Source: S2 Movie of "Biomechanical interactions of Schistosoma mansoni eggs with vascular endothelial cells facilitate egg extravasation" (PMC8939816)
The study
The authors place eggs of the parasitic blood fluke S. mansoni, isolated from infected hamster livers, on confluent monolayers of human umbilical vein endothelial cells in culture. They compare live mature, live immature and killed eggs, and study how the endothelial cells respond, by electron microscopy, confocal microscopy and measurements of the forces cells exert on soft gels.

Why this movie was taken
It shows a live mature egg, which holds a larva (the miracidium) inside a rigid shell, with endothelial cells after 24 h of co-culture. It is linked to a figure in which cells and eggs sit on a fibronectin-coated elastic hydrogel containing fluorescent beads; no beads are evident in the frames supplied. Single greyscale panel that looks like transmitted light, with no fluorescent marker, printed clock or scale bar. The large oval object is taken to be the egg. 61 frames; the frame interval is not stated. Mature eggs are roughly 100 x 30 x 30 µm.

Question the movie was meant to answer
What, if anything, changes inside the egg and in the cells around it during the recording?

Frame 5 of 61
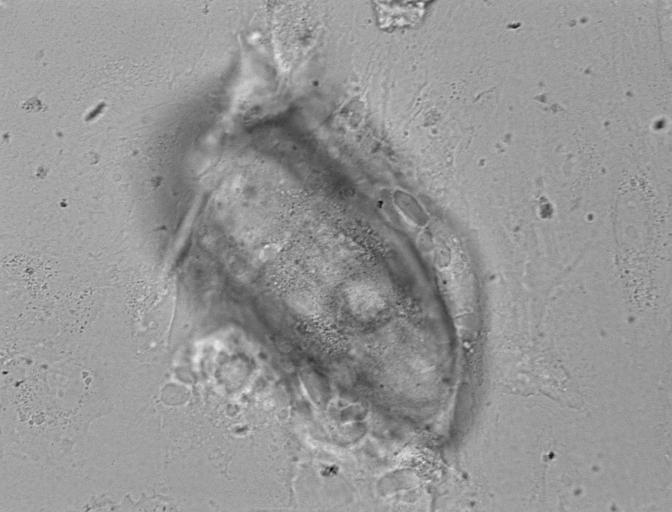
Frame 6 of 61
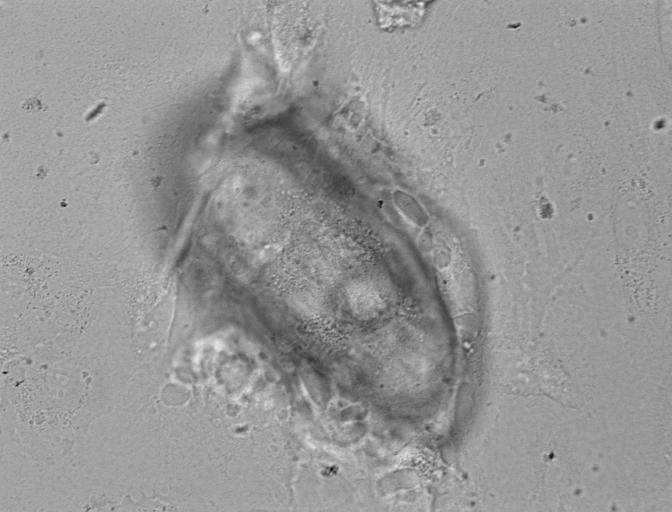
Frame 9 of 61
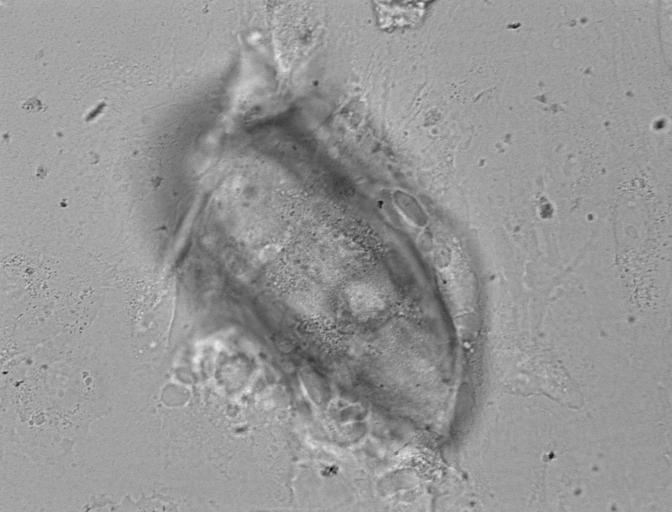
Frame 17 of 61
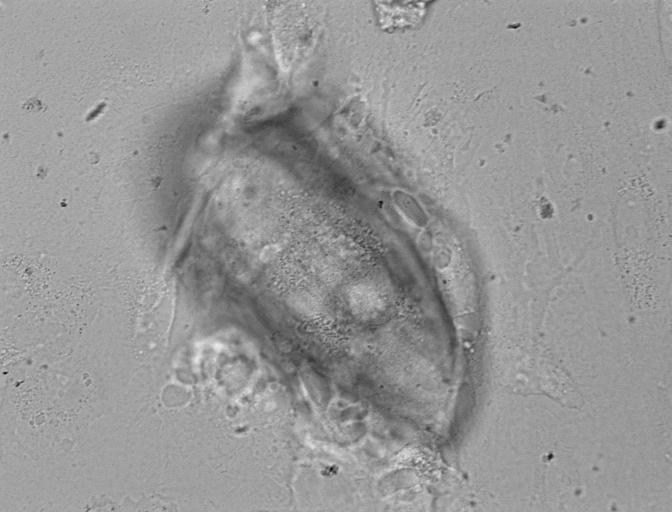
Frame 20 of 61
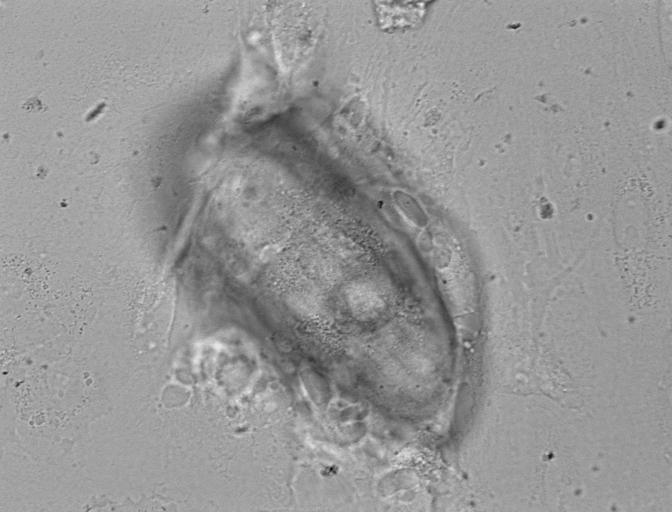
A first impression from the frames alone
A stereotyped pull-back of one larval end recurs with rests of similar length. Seen: the fine tissue gathers into a pale mass with a rounded margin, and a dark band opens at the shell tip. Onsets are near frames 5, 20, 39 and 53. Each contraction stops at about the same place, lasts about three to four frames, and is followed by a rest. Known: the miracidium has body-wall muscle, and twitching is used as a sign of viability. Inference: the repeated form and similar rests suggest a slow pattern generator or relaxation cycle, not random writhing. Four events cannot establish a rhythm. If frames are widely spaced, shorter twitches could be missed and the apparent period could be aliased.

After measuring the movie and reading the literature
Larva inside egg repeats one similar pull-back
Inside one blood-fluke egg wrapped by blood-vessel cells, one end of the larva pulled back from the shell tip four times to almost the same place, with still rests between, while the shell and the cells at its tip did not visibly move with it.

Two tests the rhythm claim needs could not be run: no killed or paralysed egg was filmed, and only one egg with four events is available. The claim is therefore limited to this larva.

A mature schistosome egg holds a finished larva that normally hatches in fresh water. Here the egg lies in culture medium, wrapped by human endothelial cells. Does the larva merely twitch, or repeat one act?

It repeats one act, in 4 of 4 events. The tissue at one end draws away from the shell tip, rounds into a pale mass, leaves a dark crescent and relaxes. Onsets are at frames 4.9, 19.6, 38.6 and 52.9, lasting 2.9-4.3 frames. The contracted patterns correlate at 0.96-0.98 across events, while four other regions give no more than 0.26. At peak the margin stops within 3 pixels of the same position, and within 8 pixels over all strongly contracted frames. The later two events are weaker, so the size is not fixed.

A focus change or host-cell squeeze is unlikely. The shell edge and pole cells hardly shift, whereas a pale body further inside is drawn about one pixel from the tip in every event. Small shifts of the left cells and mid-body in event 1 did not recur at that size. An apparent link with cells near the pole came from a box overlapping the egg and vanished outside it.

The best explanation is muscular retraction by the larva. Muscle is documented in miracidia, and twitching is a viability sign; that muscle acts here is inferred.

The first reader's pattern generator is not needed. Rests are 11.1, 14.7 and 11.4 frames. Events scattered at random would look this even about 2% of the time, but adding a refractory pause of 6 to 8 frames raises that to 11-21%. A pause after each contraction plus chance would do. The test was chosen after seeing the data. With no frame interval found, no rate can be given and aliasing stays possible.

The paper uses the movie to say that hatchable eggs contain a moving miracidium. Figs 5 and 6 and S1, S3, S4 and S7 do not plot the movement. The nearest paper, on S. japonicum eggs in water, describes arrhythmic twitching. What is left as new is the repeated form, common stopping place and measured rests in one larva: a modest detail of a familiar behaviour.

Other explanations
1. Focus jump or stage jitter (0.02). For: transmitted light is focus sensitive. Against: the shape repeats only at the tip; four other regions show no repeat; shell edge steady.
2. Endothelial squeeze (0.02). For: the cells wrap the egg, and left cells moved 0.4 px in event 1. Against: outside-cell frame differences correlate only 0.16-0.25 with events; pole and left-cell change patterns do not repeat. A box giving r=0.98 overlapped the egg interior.
3. Fluid or vacuole pulsation moving the larva passively (0.04). For: a dark crescent opens at the tip. Against: the deeper pale body is drawn along in 4 of 4 events. Not excluded by a drug test.
4. Timing wholly random (about 0.35). For: three rests, one about 30% longer; a test chosen afterwards; one larva. Against: 2.1% and 0.6% in a check.
5. Aliasing of faster twitches (0.1). For: frame interval unknown; onset takes one to two frames. Against: 3-5 consecutive contracted frames per event and no partial state in 34 rest frames.
Rivals 1-3 concern the movement; 4-5 concern its timing.

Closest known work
Nearest: PMC2575399 (passages read). S. japonicum eggs in water show 'arrhythmic twitching' and ciliary beating in the shell on video. Same: muscular movement of an unhatched larva. Differs: species, water activation, called arrhythmic, no interval data in the passages read.
PMC3078923 (passages read): S. mansoni eggs in mouse gut; 4 of 28 mature eggs twitched; a viability criterion. No form or timing in those passages.
PMC4931419 (passages read): S. mansoni eggs in water, larva rotating at 14.1 rpm; not a local retraction with rests.
PMC11349301 (passages read): maps miracidium body-wall muscle, the likely motor.
PMC8939816 (source, passages and six figures): says only that the larva moves.
PMC3894222 (not opened, search result only): serotonin excites schistosome body-wall muscle; not eggs.
Left as new: in one larva, the repeated shape, common stopping place and measured rests.

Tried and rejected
- Pattern generator from the regular rests: rejected as unneeded; a 6-8 frame refractory pause plus chance gives similar regularity.
- First null model used an assumed mean rest; replaced by one free of it, with a similar CV result.
- 'All-or-none': dropped as too strong; peak size falls from 1.19 to 0.89 and onset frames are intermediate.
- Cell response near the pole, r=0.98: the box included egg interior; outside the shell r=0.16.
- Pre-contraction build-up in cell traces: also in far-left cells, weakly tied to events; not claimed.
- Bright-peak picking on the kymograph was unstable; margin crossing used instead and its spread tested.
- Reading twitches from S3 movie: 9 refocused frames.
- Period in seconds: no frame interval found.

